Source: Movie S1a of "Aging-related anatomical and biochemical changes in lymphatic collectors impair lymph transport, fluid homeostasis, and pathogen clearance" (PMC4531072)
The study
The authors compare the structure, protein content and function of collecting lymphatic vessels from adult and aged rats and mice. For the contractility part they film mesenteric lymphatic vessels in living, anaesthetised male Fischer 344 rats aged 9 months (adult) or 24 months (aged).

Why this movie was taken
It is the adult (9-month-old) example of the contractility recordings. A loop of intestine is brought out through an abdominal incision and its mesentery, bathed in albumin-salt solution at 38 °C, is viewed by intravital microscopy with a high-speed camera. The image is greyscale, with no fluorescent marker described. Layout: the microscope view is below; above it are two graphs against time in seconds, vessel diameter (µm, left) and velocity (mm/s, right). Vessel walls were tracked automatically to obtain diameter. The time axes run to 30 s by the end of the movie and their range changes during it. There is no scale bar; the paper does not name the individual structures in the view.

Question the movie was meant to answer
Does the vessel's diameter change over time in an adult rat and, if so, how often and by how much, and what does the velocity trace do?

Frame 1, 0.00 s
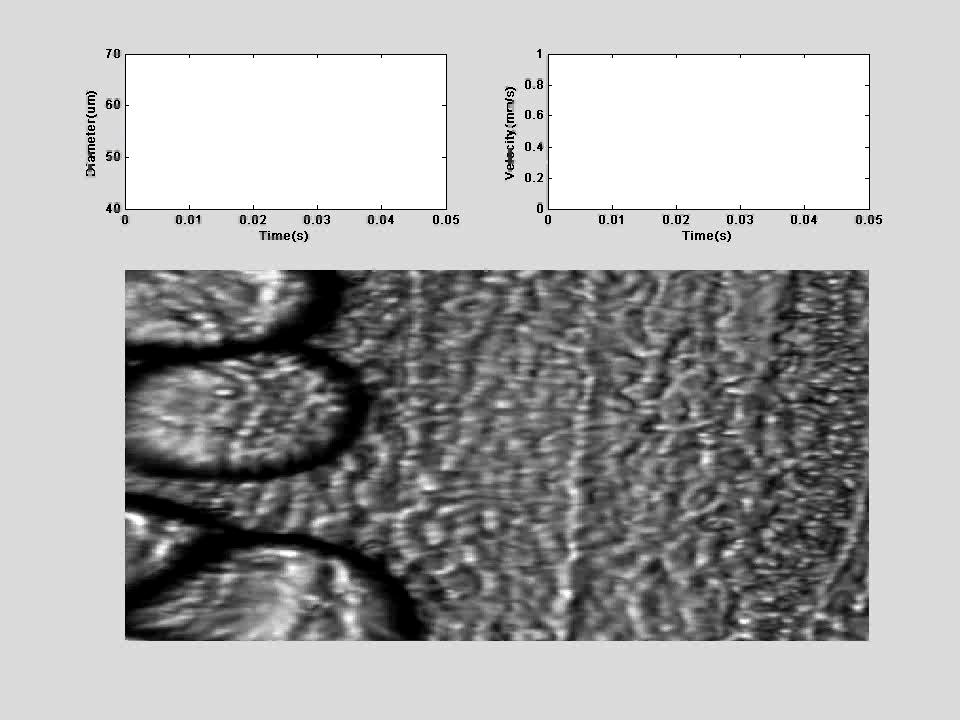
A collecting lymphatic in the living mesentery probably runs lengthwise between the two thin, bright, roughly parallel lines, which I read as its walls. The fine texture between them looks much like that of the tissue beside them, so it may belong to the overlying wall and mesothelium; no separate cell stands out in the lymph. The large, dark-rimmed rounded bodies beside it are most likely adipocytes, whose lipid refracts light strongly. The densely granular band on the far side is probably a blood vessel packed with red cells; contrast here comes only from how tissue bends light, so these identities rest on shape and texture.

In other work, such collectors are chains of pumping segments separated by one-way valves. Pacemaking depolarisation, which arises in the lymphatic muscle cells themselves (PMC12425481), triggers calcium entry and actomyosin shortening that squeezes lymph onward; relaxation then lets the segment refill. Stretch sets the rate and strength, and endothelial nitric oxide released by flow aids relaxation. The recording asks how often and how deeply this adult vessel contracts, and how the measured velocity varies alongside.

At this instant the vessel is open, its presumed walls well apart and no obvious valve or constriction in view. Both traces are still empty, so one frame cannot say whether it is filling, resting or contracting.

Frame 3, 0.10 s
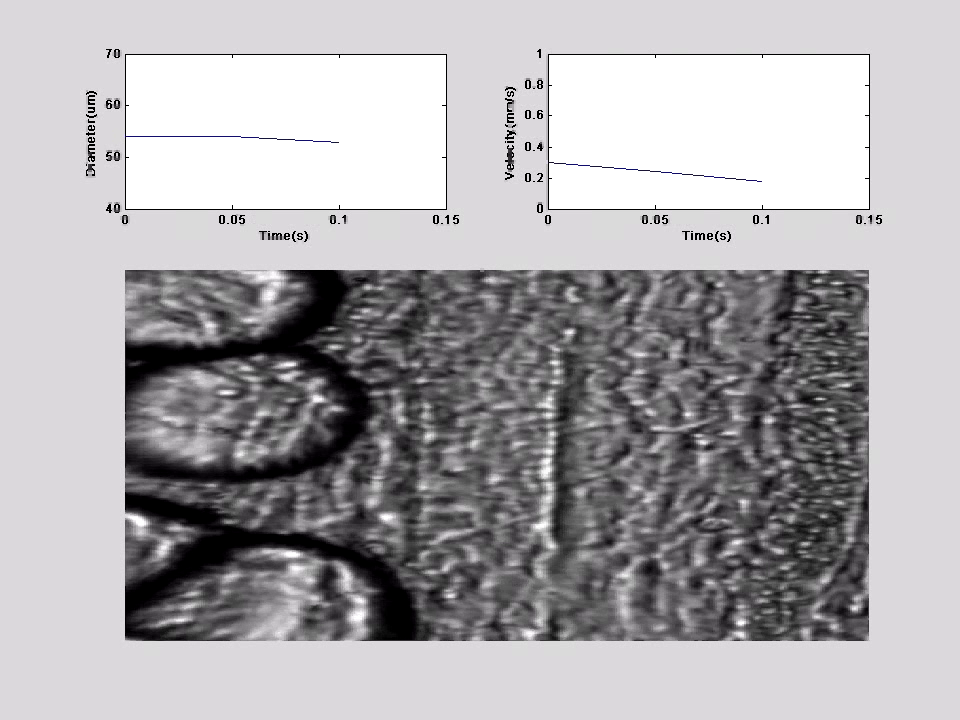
The lymphatic is contracting fast. Its presumed walls, already slanted toward each other in the first frame, close their gap by about a quarter in 0.1 s. The far line sharpens as it moves inward, and tissue on both sides follows it toward the vessel by only a small fraction of that distance, which argues for a local squeeze rather than drift of the whole tissue. Such quick closure suggests that the circular muscle along the whole visible stretch was activated almost together, probably by an action potential that had already arrived when recording began.

The tracked diameter has barely responded, holding near 54 µm and then slipping to about 53 µm. It may follow a different edge of the vessel, or average over a length that has not yet shortened.

Velocity falls from roughly 0.3 to 0.18 mm/s. This need not come from this stretch of wall, since pressure from neighbouring segments and valve position also drive lymph.

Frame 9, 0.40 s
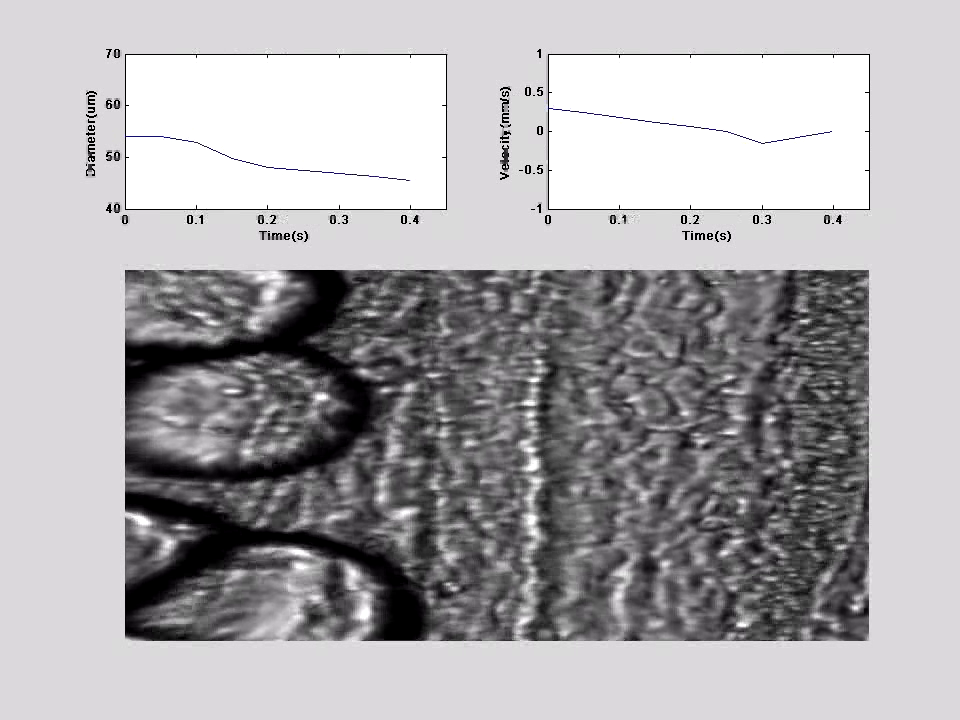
The lymphatic carries its squeeze almost to completion. Its walls end little more than half as far apart as at the start, most of that within the first 0.2 s, with the far wall moving most. The tracked diameter moves in the same direction but much less, from about 53 to 48 µm between 0.1 and 0.2 s and then slowly to about 45.5 µm, a loss of about 29% of cross-section since the start if the vessel is round. Calcium-driven shortening probably began quickly, then slowed as the muscle worked against rising pressure and neared its shortest length. If the bright lines mark the inner face of the wall and the trace an outer one, a wall that thickens as it shortens could explain part of the difference.

The adipocytes and the tissue on the other side are drawn slightly toward the vessel from both sides, as expected of a ring of muscle pulling on its attachments. The far wall brightens and looks beaded, perhaps because the shortened wall is thicker or folded.

Lymph does not surge as the vessel squeezes. Velocity falls to zero at 0.25 s and reads −0.15 mm/s at 0.3 s, the smallest step this trace shows, so a true reversal is uncertain.

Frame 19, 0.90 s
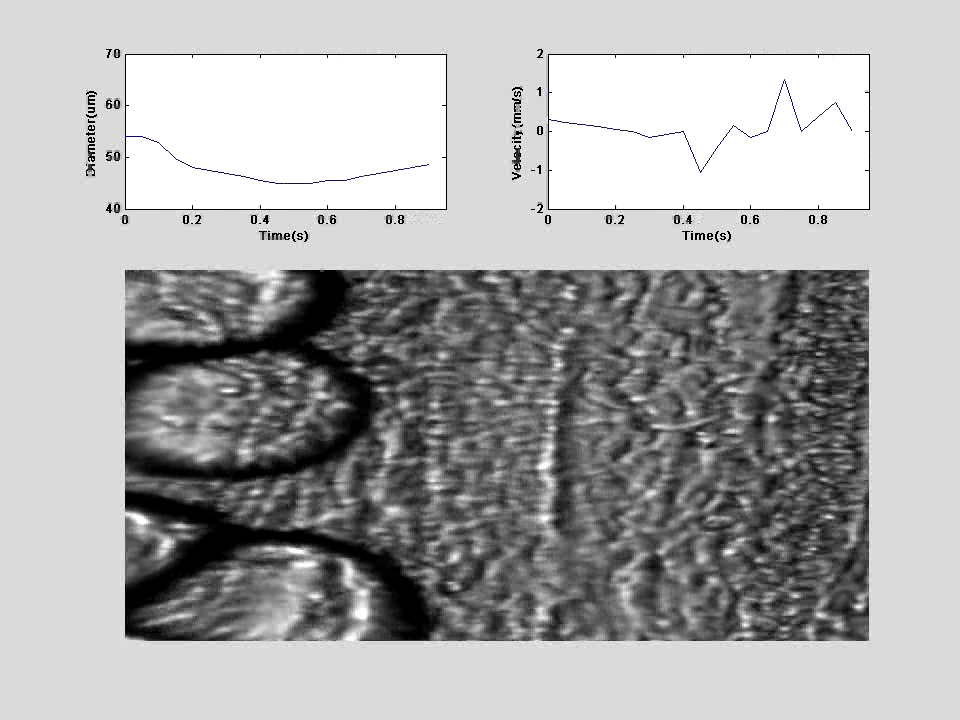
The lymphatic finishes its squeeze and starts to relax. Its tracked diameter bottoms out at about 45 µm from 0.45 to 0.55 s, together with the walls' closest approach, then climbs to about 48.5 µm, more slowly than it first fell. By the trace this beat narrows the vessel by some 17% from the opening width, or about 31% of its cross-section if round. Calcium is probably being cleared from the muscle, letting lymph pressure and elastic recoil reopen the lumen. The far wall moves outward and loses some of its beading, which fits an easing of the shortened wall. The walls have regained over a quarter of their minimum separation, against about 8% in the trace, so the two still disagree in size.

Velocity readings are largest around this turning point: about −1 mm/s at 0.45 s, then pulses of about +1.3 and +0.75 mm/s during reopening, with near-stops between. The positive pulses could be inflow refilling the segment, although sparse-cell tracking could also make such spikes. The downstream direction is not given, so negative flow could be ejection or backflow.

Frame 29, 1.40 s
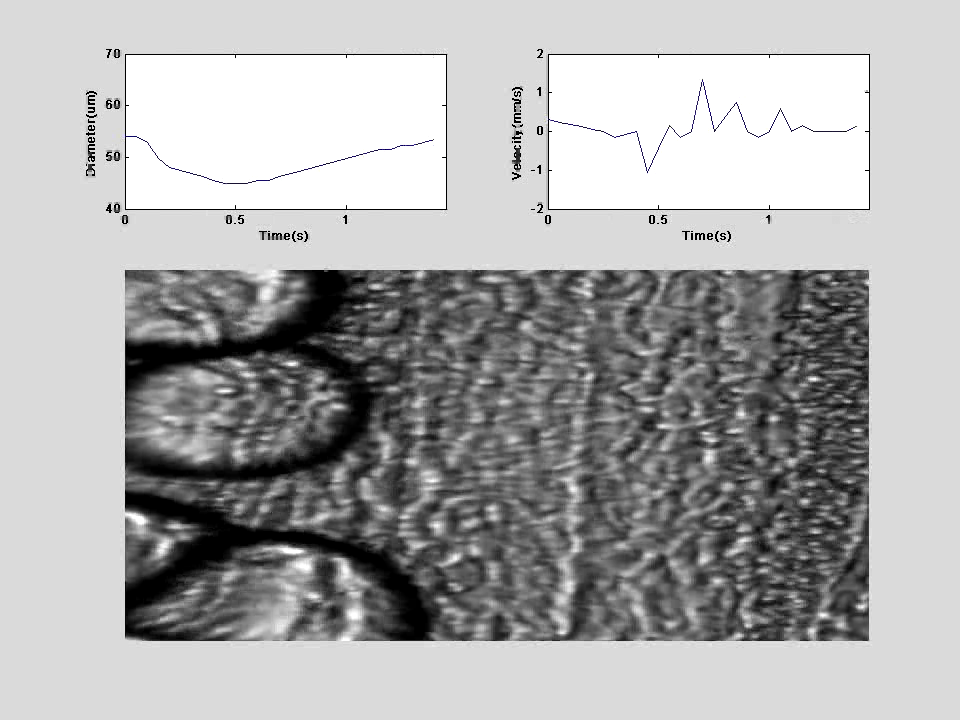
The lymphatic keeps refilling, back near the width at which the recording opened. Its tracked diameter rises from about 48.5 to 53.5 µm, while both walls keep moving apart and the far one now runs clearly through a stretch where it was blurred, perhaps because the reopened wall lies differently in focus. Reopening has taken over 0.8 s, well over twice as long as the squeeze that was recorded, and it slows after 1.15 s. Muscle tension is probably fading while the stretched wall increasingly resists further filling.

Velocity quiets as the vessel fills: one pulse reaches about +0.6 mm/s at 1.05 s, then it stays near zero. The shrinking positive pulses modestly support an inflow reading. However, the vessel still widens between 1.2 and 1.35 s while velocity reads zero. The trace moves in steps of about 0.15 mm/s, so inflow slower than that would go unseen.

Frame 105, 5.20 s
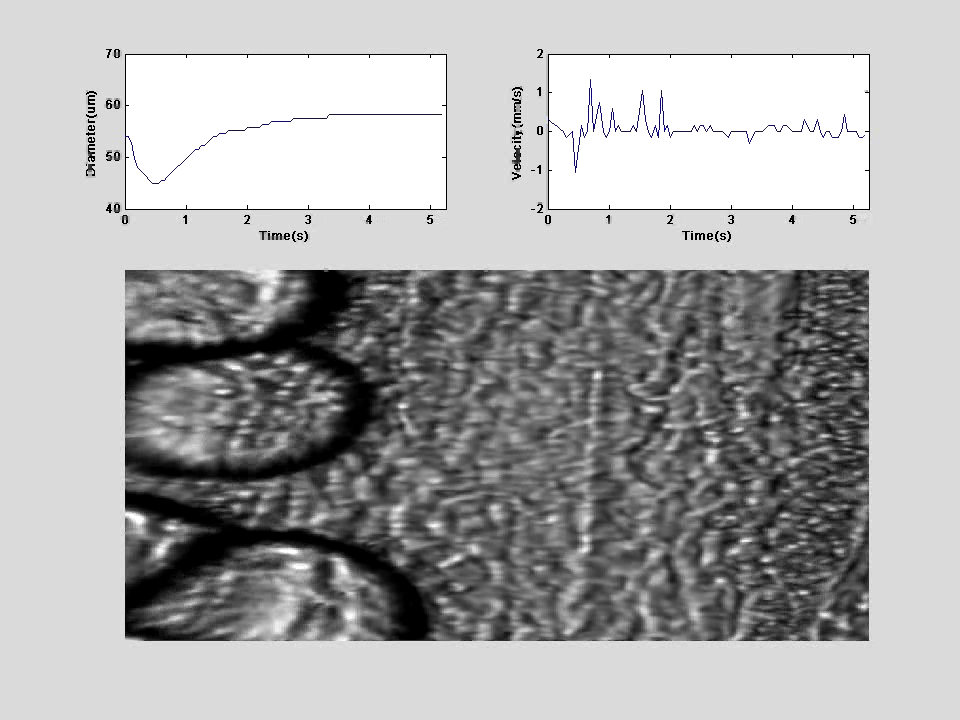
The lymphatic finishes relaxing and then rests full, with no second squeeze. Its tracked diameter rises from 53.5 to about 55 µm by 1.7 s, creeps to about 58.5 µm by 3.35 s, and stays flat. The far wall moves outward and straightens, losing its beading, as expected of a stretched, relaxed wall; the near wall is hard to trace. The walls now rest clearly farther apart than in the opening frame, so the recording probably began with the first squeeze already under way. Measured from this plateau, that squeeze took about 23% off the tracked diameter, or 41% of cross-section if round, but about half of the distance between the visible walls.

At the plateau, elastic tension probably balances lymph pressure while pacemaker depolarisation builds toward threshold. More than 5 s have passed since the last contraction began, so this interval corresponds to fewer than 12 beats per minute.

Velocity pulses of about +1 mm/s at 1.55 and 1.85 s accompany little widening, which weakens my inflow reading; neighbouring segments may drive them. Afterwards it mostly hovers near zero, reaching about +0.45 mm/s at 4.85 s without any diameter change. The fine pattern between the walls stays in place during this rest, so no passing cells are seen to account for it.

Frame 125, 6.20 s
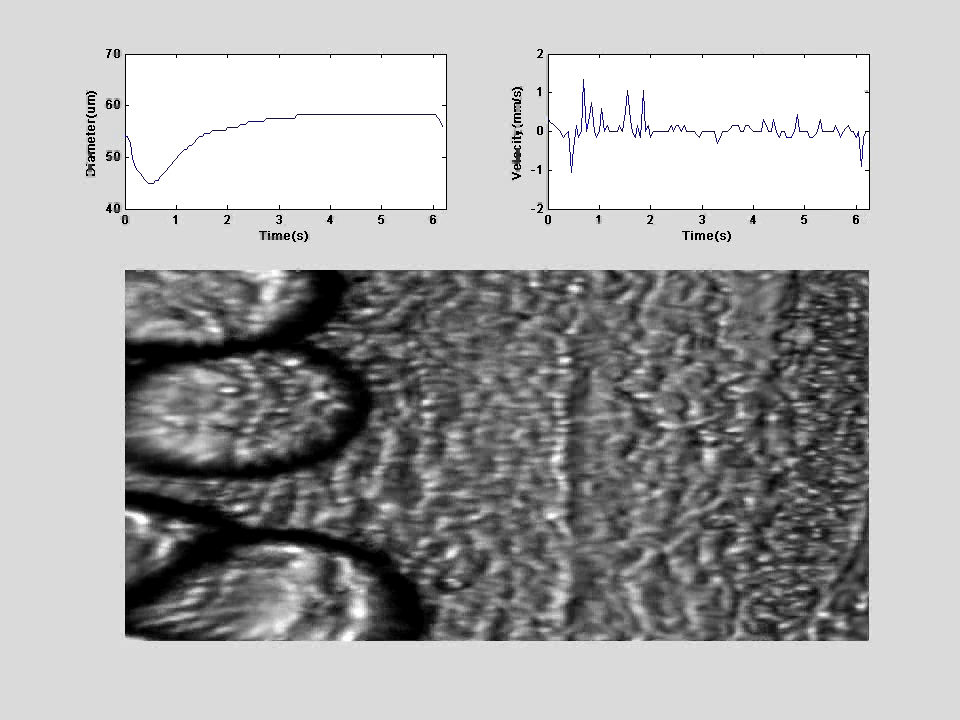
The lymphatic begins its second contraction after resting full for about 2.7 s. Its tracked diameter holds at 58.5 µm until about 6.05 s, then falls to about 56 µm by 6.2 s, an 8% loss of cross-section if round. The visible walls have by then already closed more than a quarter of their gap, most of it in the last 0.1 s, and they move almost together along the visible length. The flat rest followed by an abrupt fall fits pacemaker depolarisation reaching threshold and letting calcium into the lymphatic muscle. The far wall becomes beaded again and the near wall reappears. In both beats the walls move earlier and farther than the trace reports.

The tissue around the vessel is tugged slightly along the vessel axis as the squeeze starts, opposite to the tug at the start of the recording. In other work, contraction waves in rat mesenteric lymphatics can travel either with or against lymph flow (PMC12148206), so a change in the end from which the wave arrives is one possible cause.

About 6 s separates the two beats, giving roughly 10 per minute from this single interval.

Velocity stays near zero during rest, apart from about +0.3 mm/s at 5.3 s, then swings to about −0.9 mm/s at 6.1 s and back to zero. A negative spike has now accompanied both squeezes, though this one comes early and the first came near minimum diameter.

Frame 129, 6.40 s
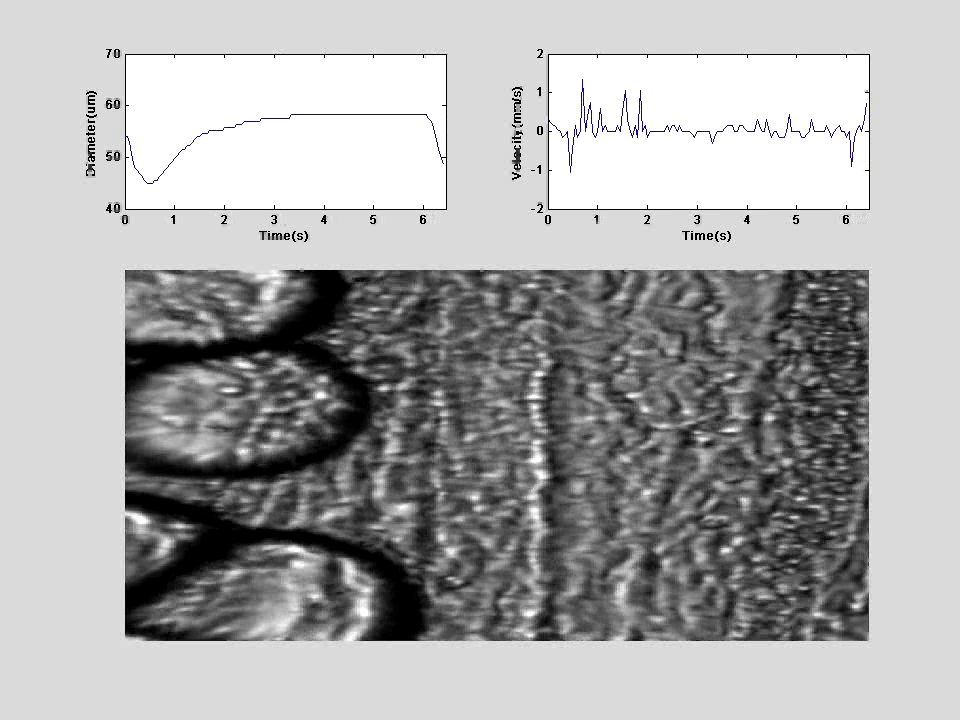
The lymphatic drives its second squeeze almost to the end. Its visible walls close another 30% of their gap and stand about half as far apart as at rest. They moved fastest between 6.1 and 6.2 s and are now slowing, as expected if the muscle was activated nearly at once and then met rising pressure and its own limit of shortening. The tracked diameter catches up later, from about 56 to 52 µm by 6.3 s and then to about 49 µm, a loss of roughly 30% of the resting cross-section if round. The trace therefore seems to speed up while the walls are already slowing, so its gentle start probably does not reflect slow recruitment of muscle.

The far wall moves farther than the near one, brightening and beading along most of its visible length, while the near wall becomes easier to trace.

Velocity rises slightly, returns toward zero, then reaches about +0.75 mm/s while the lumen is still narrowing. This weakens my earlier reading of positive flow as inflow. The earlier negative spike could instead be brief backflow before an upstream valve closed, with forward ejection now following, but no valve is visible.

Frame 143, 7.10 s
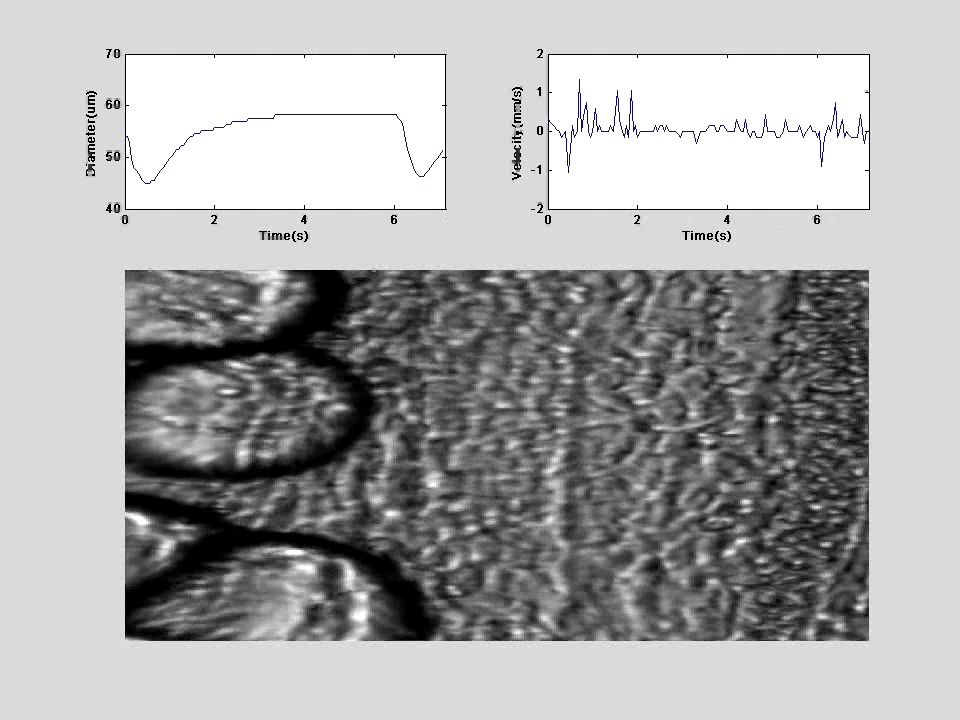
The lymphatic completes its second squeeze and is already refilling. Its tracked diameter bottoms out near 46 µm at about 6.6 s, then rises to about 51.5 µm. From rest it narrowed by about 21%, or 38% of cross-section if round, nearly matching the first beat; the visible walls again closed by about half. That similarity suggests that comparable filling stretch and pacemaker input produced both squeezes.

Reopening runs at about half the average rate of shortening, probably as calcium is cleared from the muscle and cross-bridges let go. Both presumed walls move apart. The far wall still looks beaded at 7.0 s despite the wider lumen, so its shape may ease late; its fading by 7.1 s could partly be a focus effect. The walls again separate proportionally much more than the trace.

Velocity reaches only about +0.3 mm/s near minimum diameter and +0.45 mm/s at 6.95 s, followed by a dip to about −0.3 mm/s. Reopening lacks the first beat's large positive pulses, so refilling does not reliably produce them; sparse-cell tracking or neighbouring segments may matter more.

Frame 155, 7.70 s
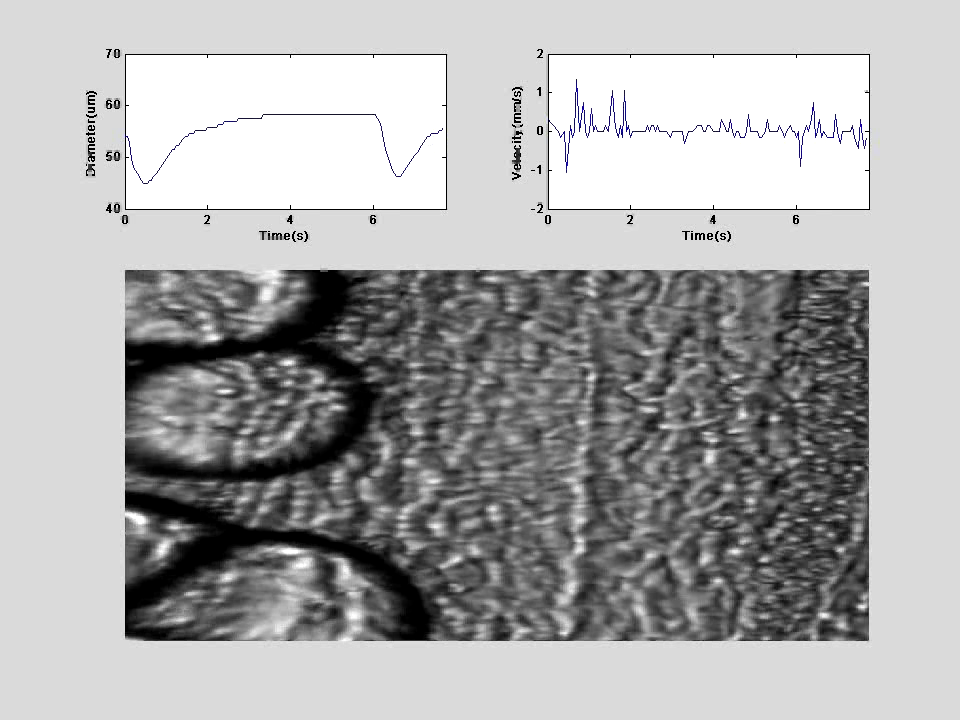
The lymphatic refills most of the way, quickly at first and then more slowly. Its tracked diameter rises from about 51.5 to 54 µm by 7.35 s, then creeps to about 55.5 µm, recovering roughly 90% of its resting cross-section if round. Recovery from 46 to 55.5 µm takes about 1.1 s, much as in the first beat, so muscle relaxation and filling appear repeatable. The slowdown probably reflects elastic resistance catching up with filling pressure as remaining muscle tension fades.

The far wall moves outward and sharpens into a straighter line with only mild beading, while the adipocytes stay nearly still. This supports gradual easing of folds, and its reappearance makes focus the likelier cause of the fading I noted at 7.1 s.

Lymph velocity fluctuates between about −0.45 and +0.3 mm/s late in this refill, mainly negative, whereas the first refill brought large positive pulses. Flow direction therefore does not follow this segment's diameter alone; pressure from neighbouring segments or noise from sparse-cell tracking could explain the difference.

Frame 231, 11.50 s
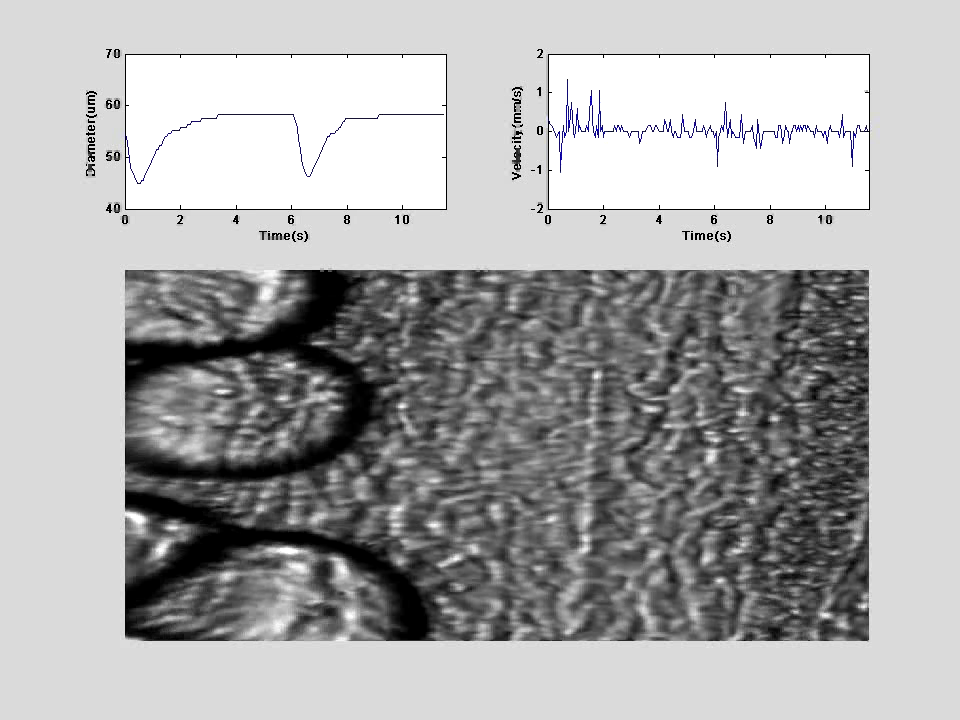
The lymphatic finishes its second refill and rests full again. Its tracked diameter climbs from about 55.5 to 57.5 µm by 8 s, then reaches 58.5 µm near 9.1 s in one small step, perhaps the tracker's resolution limit. It stays there, while the far wall straightens and settles slightly outward. The trace reaches 57.5 µm sooner after the minimum than in the first beat, about 1.4 against over 2 s, but the visible walls reopen at nearly the same pace in both. Muscle relaxation and filling are therefore probably much alike, and returning to the same plateau suggests that filling pressure and wall elasticity have not changed.

No third beat has started 5.4 s after the second began, so pacemaker depolarisation is presumably still below threshold.

Velocity stays mostly near zero but reaches about +0.45 and then −0.9 mm/s near 10.6–11 s, without any diameter change. Negative spikes therefore do not require a local squeeze. The fine pattern between the walls shows no passing object at those moments, so tracking noise is a real possibility beside flow driven by neighbouring segments.

